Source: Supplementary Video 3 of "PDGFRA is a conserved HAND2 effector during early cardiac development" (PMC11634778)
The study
The authors ask how the transcription factor HAND2 acts in early heart development. Most of the work is in zebrafish; to test relevance to mammals, they differentiate mouse embryonic stem cells (mESCs) into cardiac cells and lower or raise Hand2 in them.

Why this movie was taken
It is part of the basic description of the mESC differentiation culture. Embryoid bodies were formed in hanging drops (2 days), kept in suspension (about 4 days), then plated on gelatin-coated dishes in cardiac differentiation medium with VEGF, bFGF, FGF10, XAV939 and ascorbic acid. One panel, greyscale transmitted light (it looks like phase contrast; the paper does not say), with no fluorescent marker mentioned. The dark curved area at the right is outside the field of view. The line (V6.5 or E14), any Hand2 treatment, the exact time after plating, frame interval and scale are not stated; no clock or scale bar is seen in the two frames checked. Many frames are repeats (about 456 distinct of 1822).

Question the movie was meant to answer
What do the plated cells do during the recording, and where in the field?

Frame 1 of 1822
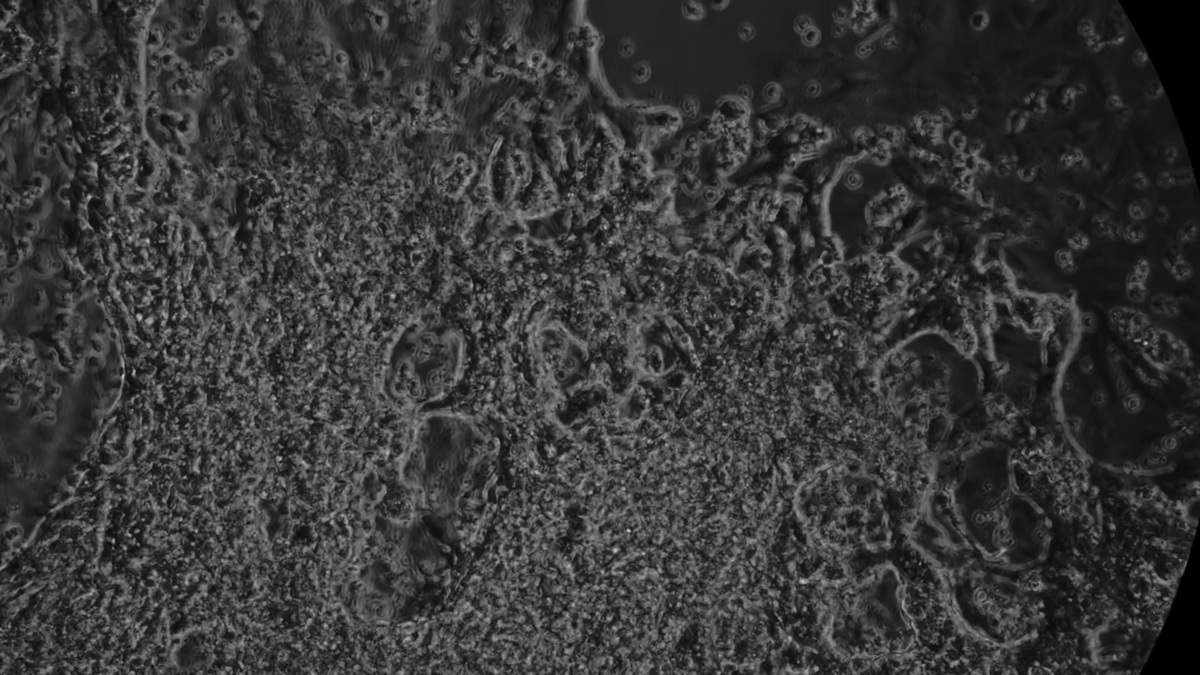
The culture is an outgrowth from plated embryoid bodies: mouse embryonic stem cells that aggregated in hanging drops, began forming germ-layer derivatives in suspension, then attached to gelatin and spread. In the cardiac medium, XAV939 stabilises Axin and so dampens Wnt/β-catenin signalling, which in other work steers mesoderm toward cardiac progenitors, while VEGF and FGFs support cardiovascular cells. Such cultures usually stay mixed, with cardiomyocytes beside endothelial, smooth-muscle-like, fibroblast-like and endodermal cells. Once cardiomyocytes assemble sarcomeres and handle calcium, spontaneous depolarisation releases calcium that drives actomyosin shortening, and gap junctions can spread the excitation so that a patch contracts together. The recording therefore tests whether any of these cells contract, where, and whether they act in step; HAND2 itself is not reported here.

At this moment the cells have already formed a dense, probably multilayered sheet, its granular texture hiding single-cell borders. Within it, cells line rounded, sharply rimmed spaces, which could be fluid-filled cysts, vessel-like cavities or simply gaps in the sheet. Toward its margin the sheet breaks into cords and strands bordering sparsely populated areas, where rounded cells, possibly loose or dying, are scattered. Contrast comes from refraction and thickness, so cell identity cannot be read, and one still frame cannot show contraction.

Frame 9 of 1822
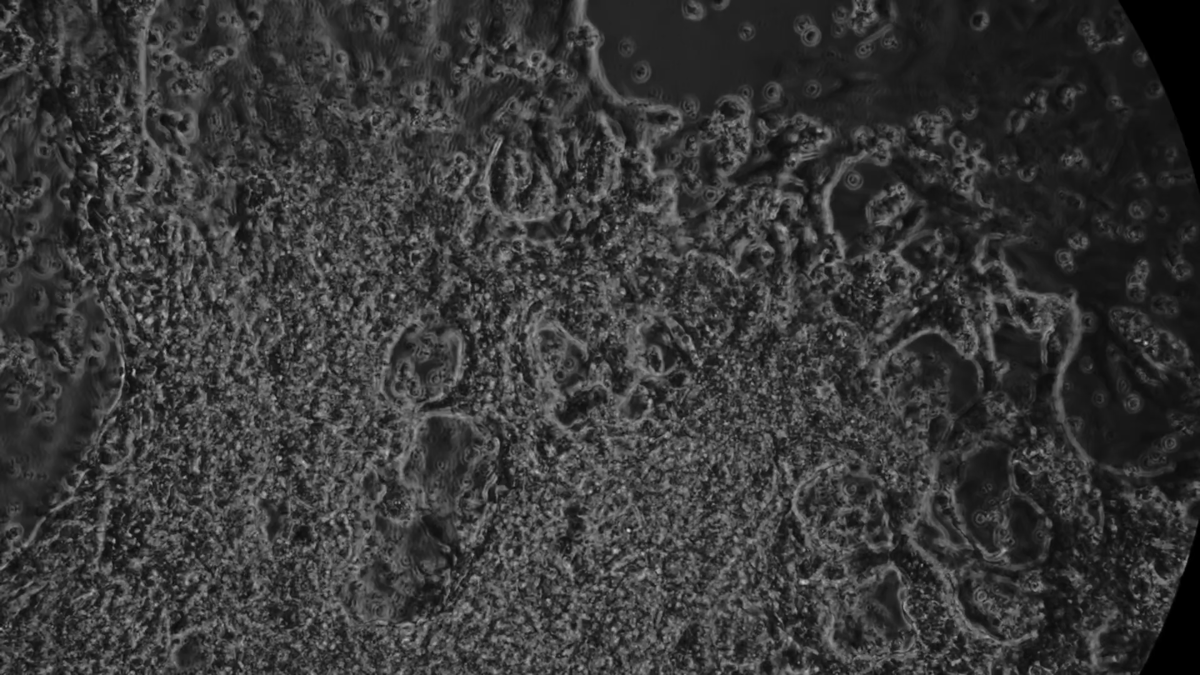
Part of the sheet is already moving, and the movement near the centre is probably relaxation. Between frames 1 and 9, cells around the smaller central cavities and in the upper cords move apart again, and the openings among those cords look rounder. Over the same few frames, cells in the cords near the thin margin and below the cavities there close in and then spread, and the tissue at the far edge closes in last. The dense sheet beside the sparse gap hardly moves, the outer margin shifts little, and the loose cells hold their places, so stage drift or flow of medium is unlikely.

Neighbouring regions therefore appear to be in different parts of a contraction cycle. In other mESC cultures, cardiomyocytes depolarise, calcium activates their sarcomeres, and clearing that calcium lets the tissue lengthen again. If that is happening here, the recording starts partway through a beat, with the centre relaxing as more distant tissue is still shortening. Some cells that move may be passive neighbours dragged through junctions and matrix. One passage cannot show a rhythm, and neither calcium nor voltage is reported.

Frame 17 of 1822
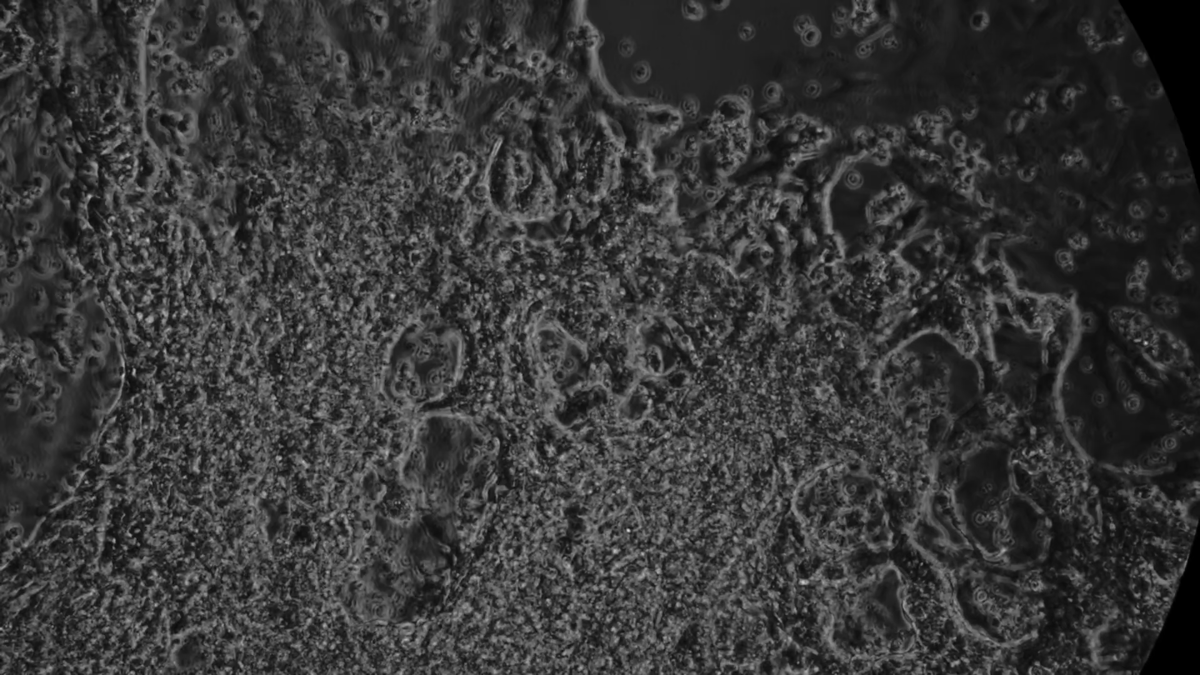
Most of the tissue settles into a short rest, probably mechanical diastole, and a new contraction begins at its end. From frame 9, cells in the cords near the thin margin and at the far edge finish moving back, and the central cavities and upper cords keep the more open form they had just reached. Then, between frames 13 and 17, cells in the dense sheet beside the sparse gap start to draw toward one another, while most other tissue is still. The loose rounded cells stay put.

The stillness fits a phase in which cytosolic calcium is low, sarcomeres are relaxed and stretched matrix has sprung back. The open cord spaces are then the resting form, not a displacement that failed to reverse. The restart in one place suggests that the sheet beside the gap fires earlier than the rest of the field. That could be a local pacemaking group, or excitation arriving from tissue outside the view. Only the start of this movement is seen here, so its strength and spread cannot yet be judged.

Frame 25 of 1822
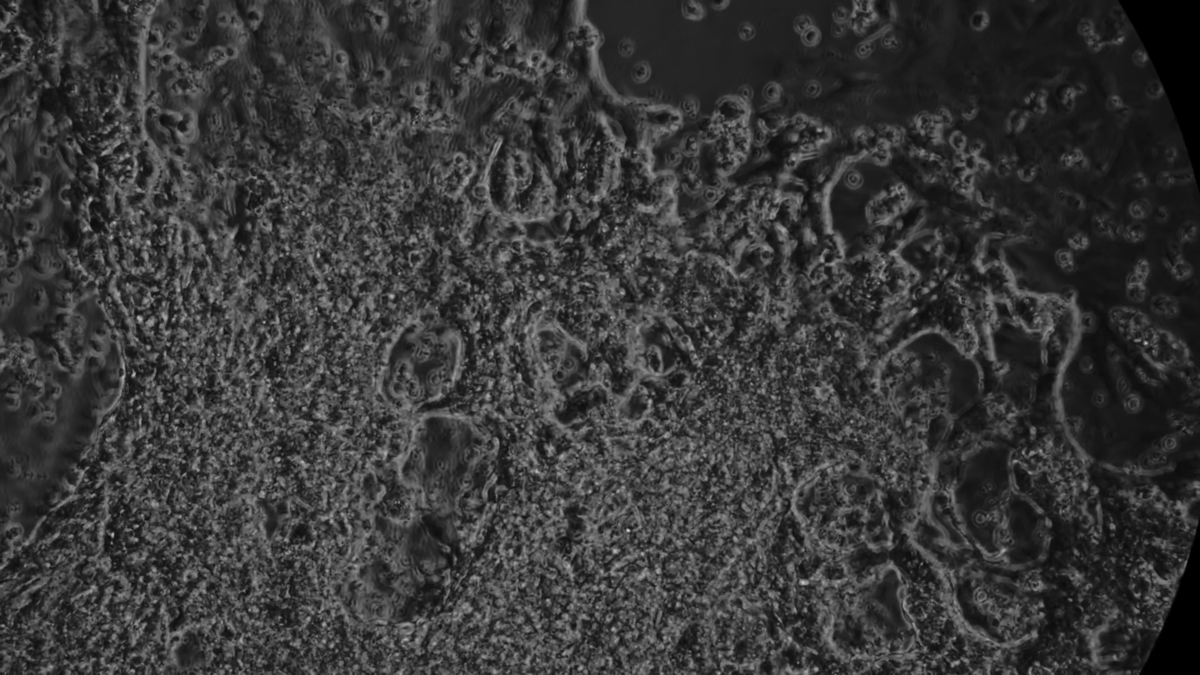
The dense sheet beside the sparse gap contracts strongly. Its cells are drawn together, moving by up to about a fifth of a rounded cell's diameter, and local area falls by roughly 4% near frame 21. Cells at the gap's edge slide along the border, while the loose cells inside the gap stay put. The near walls of the paired central cavities are pulled toward the contracting sheet, and tissue beyond them is dragged the same way. The cords near the margin and the outer margin hardly move.

Cells converging from several sides on local centres point to shortening within the tissue, which stage drift or a change of focus would not produce. It fits many cardiomyocytes activating their sarcomeres close together in time, probably coupled by gap junctions. The cavity walls move without closing in, so they are probably passive. By frame 25 the earliest part of the sheet is lengthening again while its lower part is still shortening, so activation and relaxation appear to travel through the sheet. Where the excitation starts cannot be read from motion alone.

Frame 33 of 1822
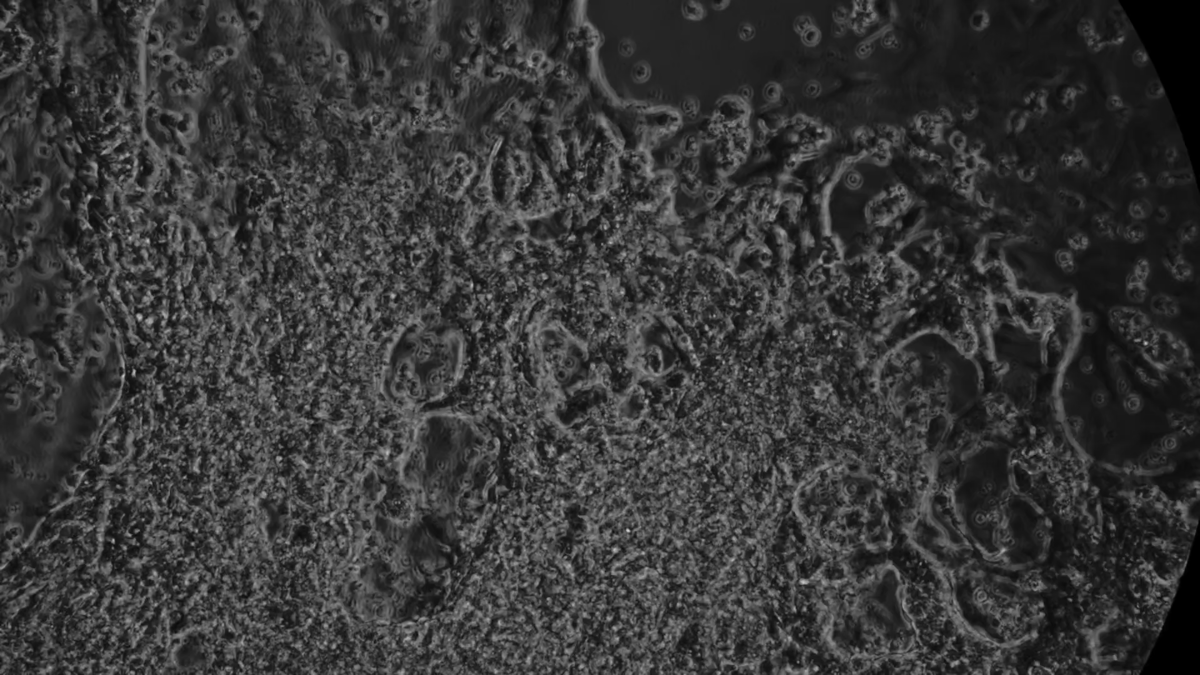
The contraction sweeps on from the sheet beside the gap into the centre, then the upper cords. By frame 29, cells around the smaller central cavities are drawn together; by frame 33 the upper cords have closed in, narrowing the opening among them, and the cords toward the thin margin are shortening too. Meanwhile the sheet beside the gap has returned almost to its resting form. The outer margin moves very little and the loose cells do not follow.

This succession completes one cycle for the first region and shows the next regions contracting later. The narrowing near the cords is therefore probably active shortening, and their wide form is rest. A wave of excitation passing between coupled cardiomyocytes, each releasing and then clearing calcium, would explain why relaxation follows behind contraction. Pull alone could move neighbours, but passive tissue beside a contracting patch should be stretched, whereas the centre closes in on itself. In other stem-cell-derived cardiac sheets the order of contraction need not exactly match the order of electrical excitation (PMC7511828), so this is a mechanical sequence first.

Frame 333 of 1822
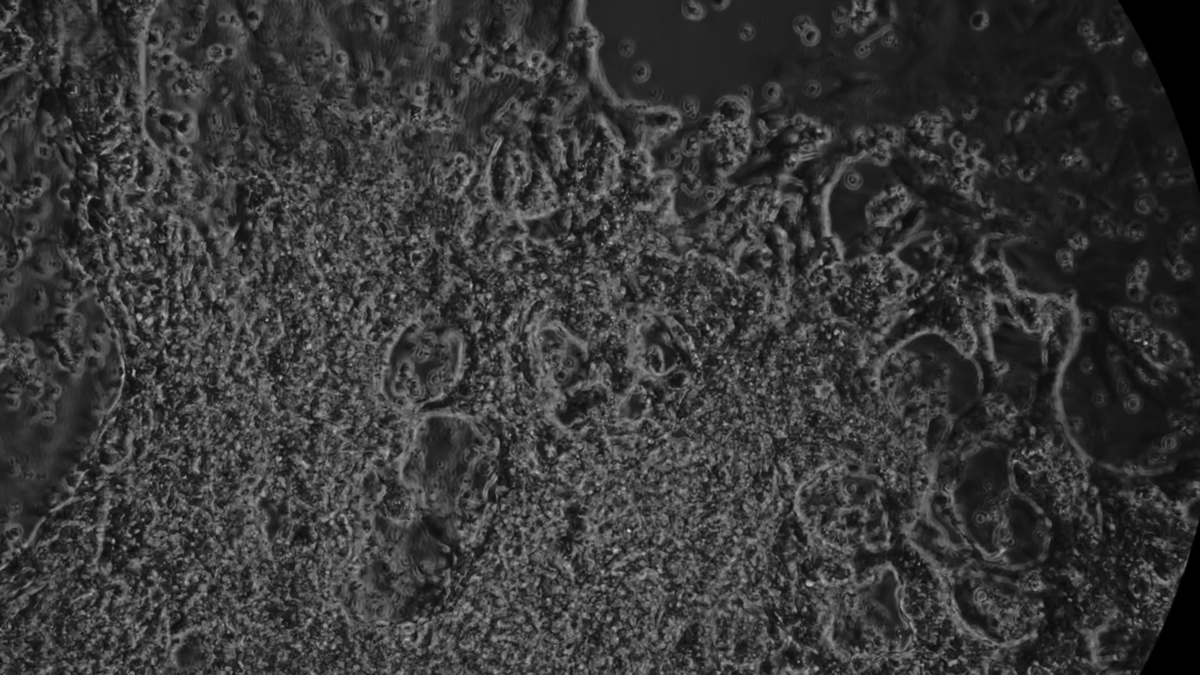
The tissue beats rhythmically, and nearly the whole connected sheet takes part. Nine beats pass between frames 33 and 333, one every 33 frames or so, each repeating the same sequence. The dense sheet beside the sparse gap closes in first, then the tissue around the smaller central cavities about 8 frames later, the upper cords about 12, the cords toward the margin and below the cavities there about 16, and the far edge of the tissue about 22. The upper cords and marginal cords are shortened at frame 333, while the first sheet has already relaxed. The outer margin moves very little.

A fixed order over nine beats strongly suggests functional cardiomyocytes in several regions, paced from one dominant source in or beyond the sheet beside the gap and joined by electrical coupling. In mESC-derived cardiomyocytes, spontaneous beating depends on L-type calcium channels and sodium-calcium exchange and is modulated by pacemaker current and sarcoplasmic calcium release (PMC6042741); none of these is reported here. Return to the same form after each beat fits elastic recoil of junctions and matrix.

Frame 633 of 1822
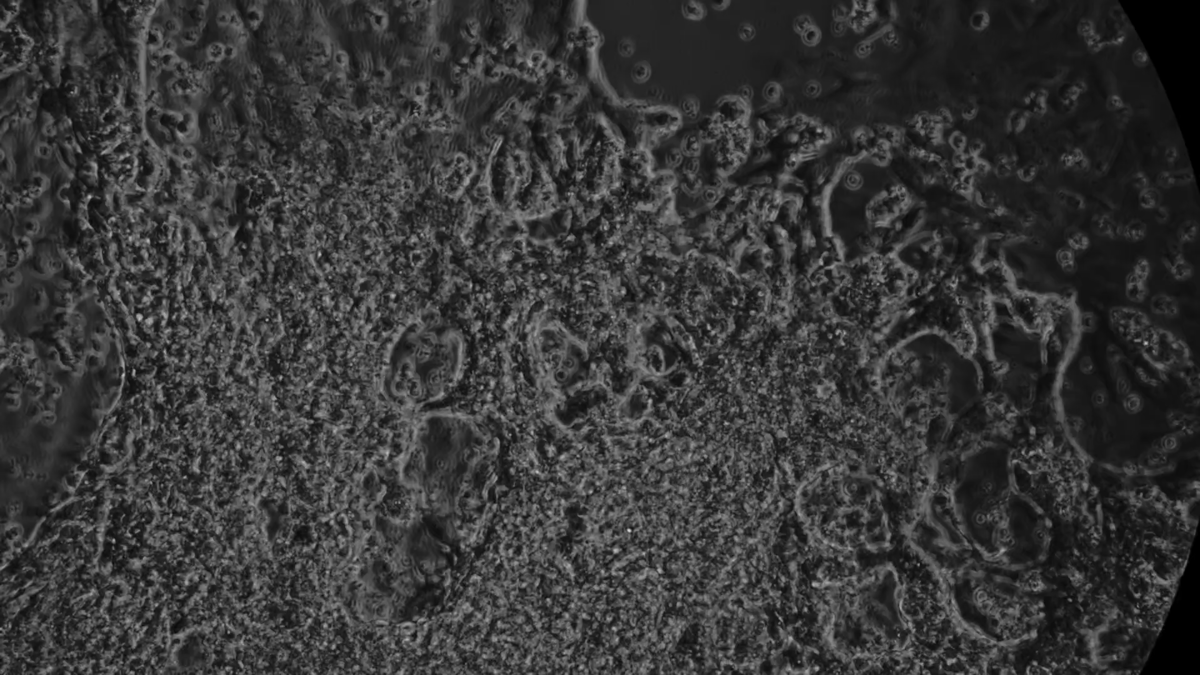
The wave of contraction keeps its rate, order and reach through another nine beats. The dense sheet beside the gap still leads, the centre and upper cords follow, and the cords toward the margin and far edge come last. The central cavities and marginal cords regain their form after each beat, and no new region visibly joins or drops out.

Stable order fits a persistent pacing site and lasting electrical connections. Not every moving cell need contract. Tissue around the paired central cavities is displaced but hardly closes in, so it is probably dragged by its neighbours, while the sheet beside the gap, the centre and the cords each shorten in turn. In cultures of neonatal rat heart cells, branching cardiomyocyte networks carry excitation through tissue containing many non-conducting cells (PMC6438583); a similar network could link these beating areas across a mixed sheet. To keep this up, the cells must pump calcium back into stores or out and use ATP for that and for cross-bridge cycling.

Between two cavities near the margin, a cell or small cell group is also edging gradually toward the dark gap, by only a fraction of a cell diameter so far.

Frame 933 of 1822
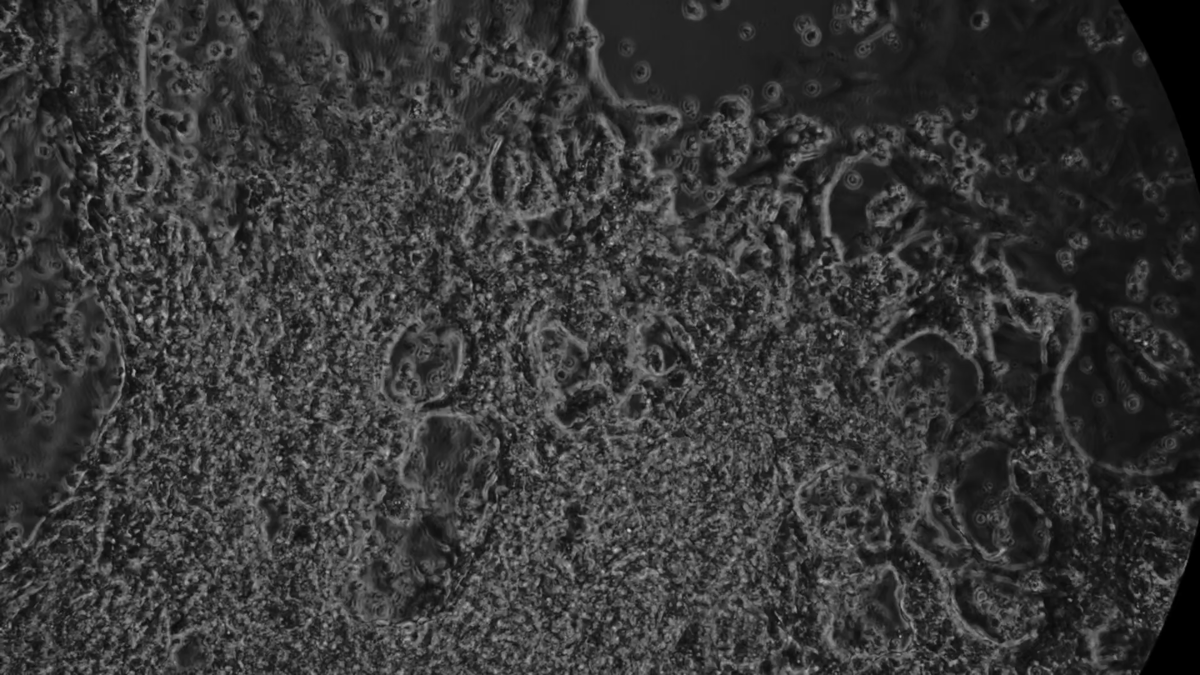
Nine more waves of contraction cross the sheet in the same order, so the beating is sustained. As each wave approaches the cords, the tissue just ahead spreads slightly before it closes in, and the sheet already passed lengthens. Cells around the ring-like structure are drawn toward the contracting central tissue and then return, more visibly than most cavity walls.

Pre-stretch ahead of the wave probably arises because shortening cardiomyocytes pull on neighbours that are still relaxed. It shows that the tissue is mechanically joined, while the later closing in suggests those neighbours then contract themselves. Junctions, cytoskeleton and matrix probably store and return part of each pull. The ring may be a compliant, passive structure that makes nearby shortening easy to see, so it need not contain cardiomyocytes.

Near the margin, the cell or small group between two cavities has moved further into the gap. Out among the loose cells, at least one rounded cell has shifted most of its own diameter since the start, without following the beat. Such slow displacement is probably drift or loosening rather than contraction.

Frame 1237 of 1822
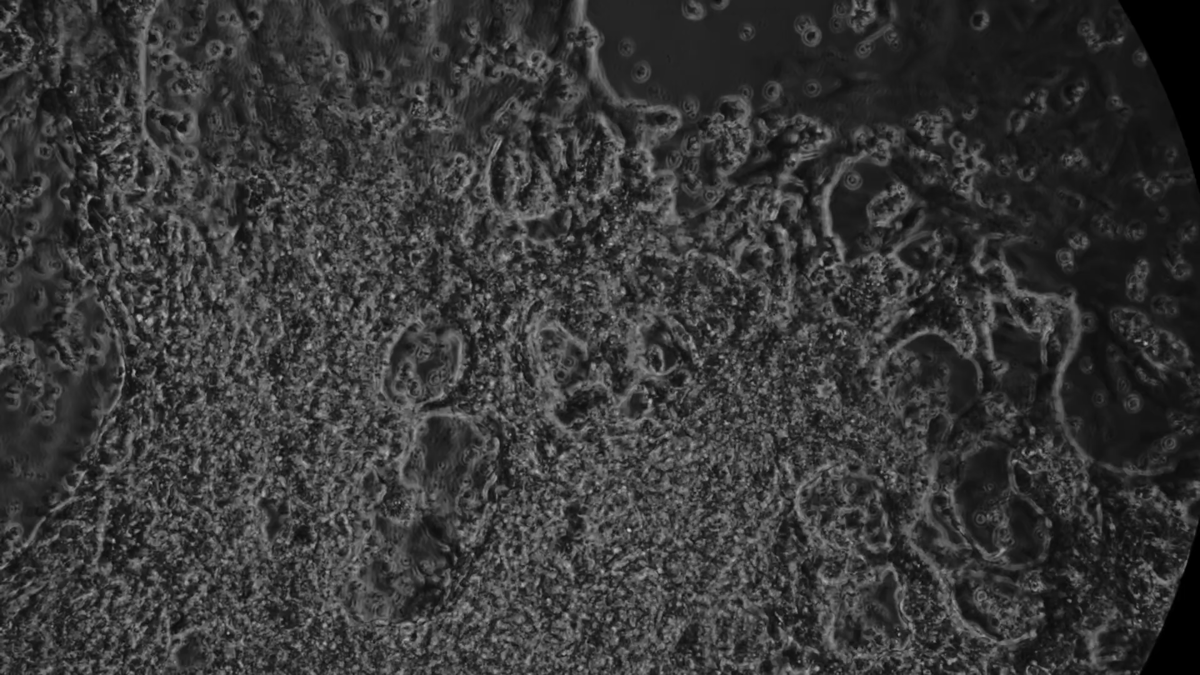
The same wave keeps crossing the tissue, with another nine beats at about 33 to 34 frames each. At frame 1237 the central tissue is lengthening while the cords toward the margin and below the cavities there are shortened. Each region closes in for only about a fifth of the cycle and then returns, and the cavities keep their broad layout.

The lack of net shortening argues against sustained contracture, in which calcium would stay high and the tissue would remain drawn in. It fits brief contraction followed by nearly complete relaxation in each region. Regions relax in turn, so part of the sheet is nearly always moving even though each part rests for most of the cycle. Membrane currents and calcium cycling probably pace the beat, but neither mechanism nor the pacing cells can be read from motion.

Between two cavities near the margin, the advancing edge has narrowed the dark gap further. Because it progresses in one direction while the beat-linked movement reverses every cycle, the two are distinct processes, or the beat may gradually work a loosely held cell forward.

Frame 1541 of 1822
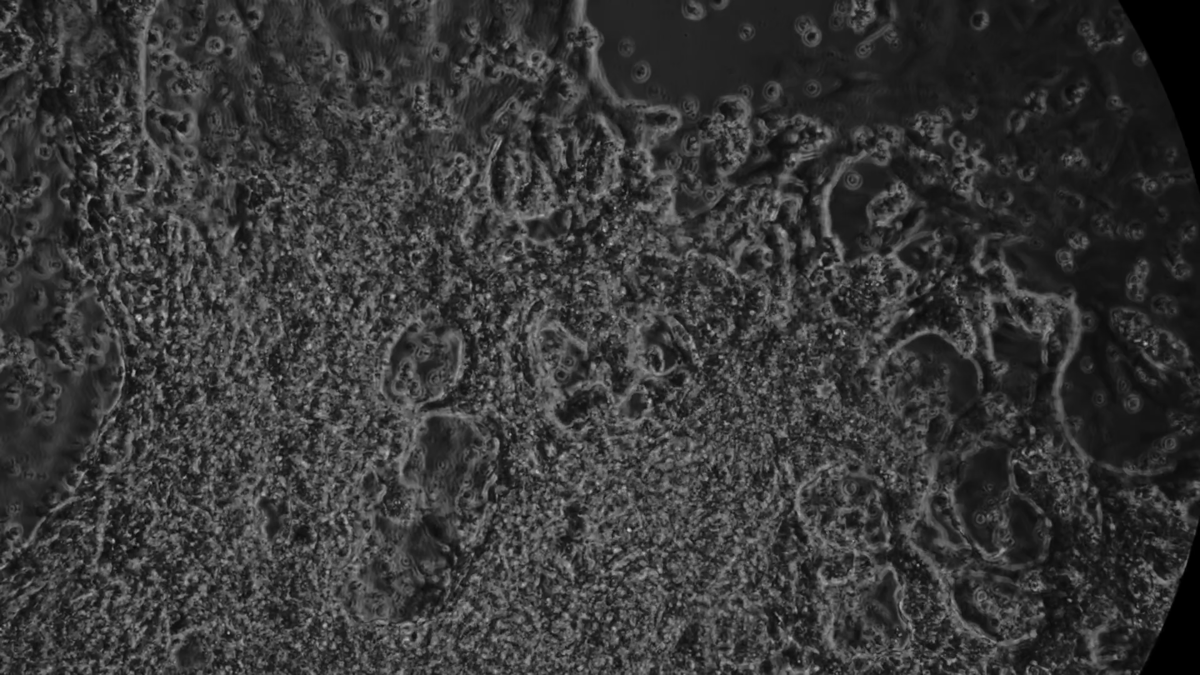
The sheet goes on beating in the same order for nine more beats. In the cycle before frame 1541, tissue around the smaller central cavities rests while the sheet beside the gap contracts, then closes in itself. As it does, the wall and ring of one cavity are pulled toward the contracting central tissue, the space beside the ring opens, and both then spring back. At frame 1541 the upper cords and the cords toward the margin are shortened in their turn.

The cavity's open form is thus its contracted-neighbour state: cardiomyocytes outside it probably shorten and draw its wall outward. Its long rest is local. Across the whole field there is only a brief pause, after the far edge relaxes and before the leading sheet contracts again, which fits slow pacemaker depolarisation in the leading cells between one calcium transient and the next.

Near the margin, the edge between two cavities has now nearly bridged the dark gap. The layout is otherwise preserved. Whether this is a moving cell, a swelling wall or a drifting fragment cannot be told from transmitted light.

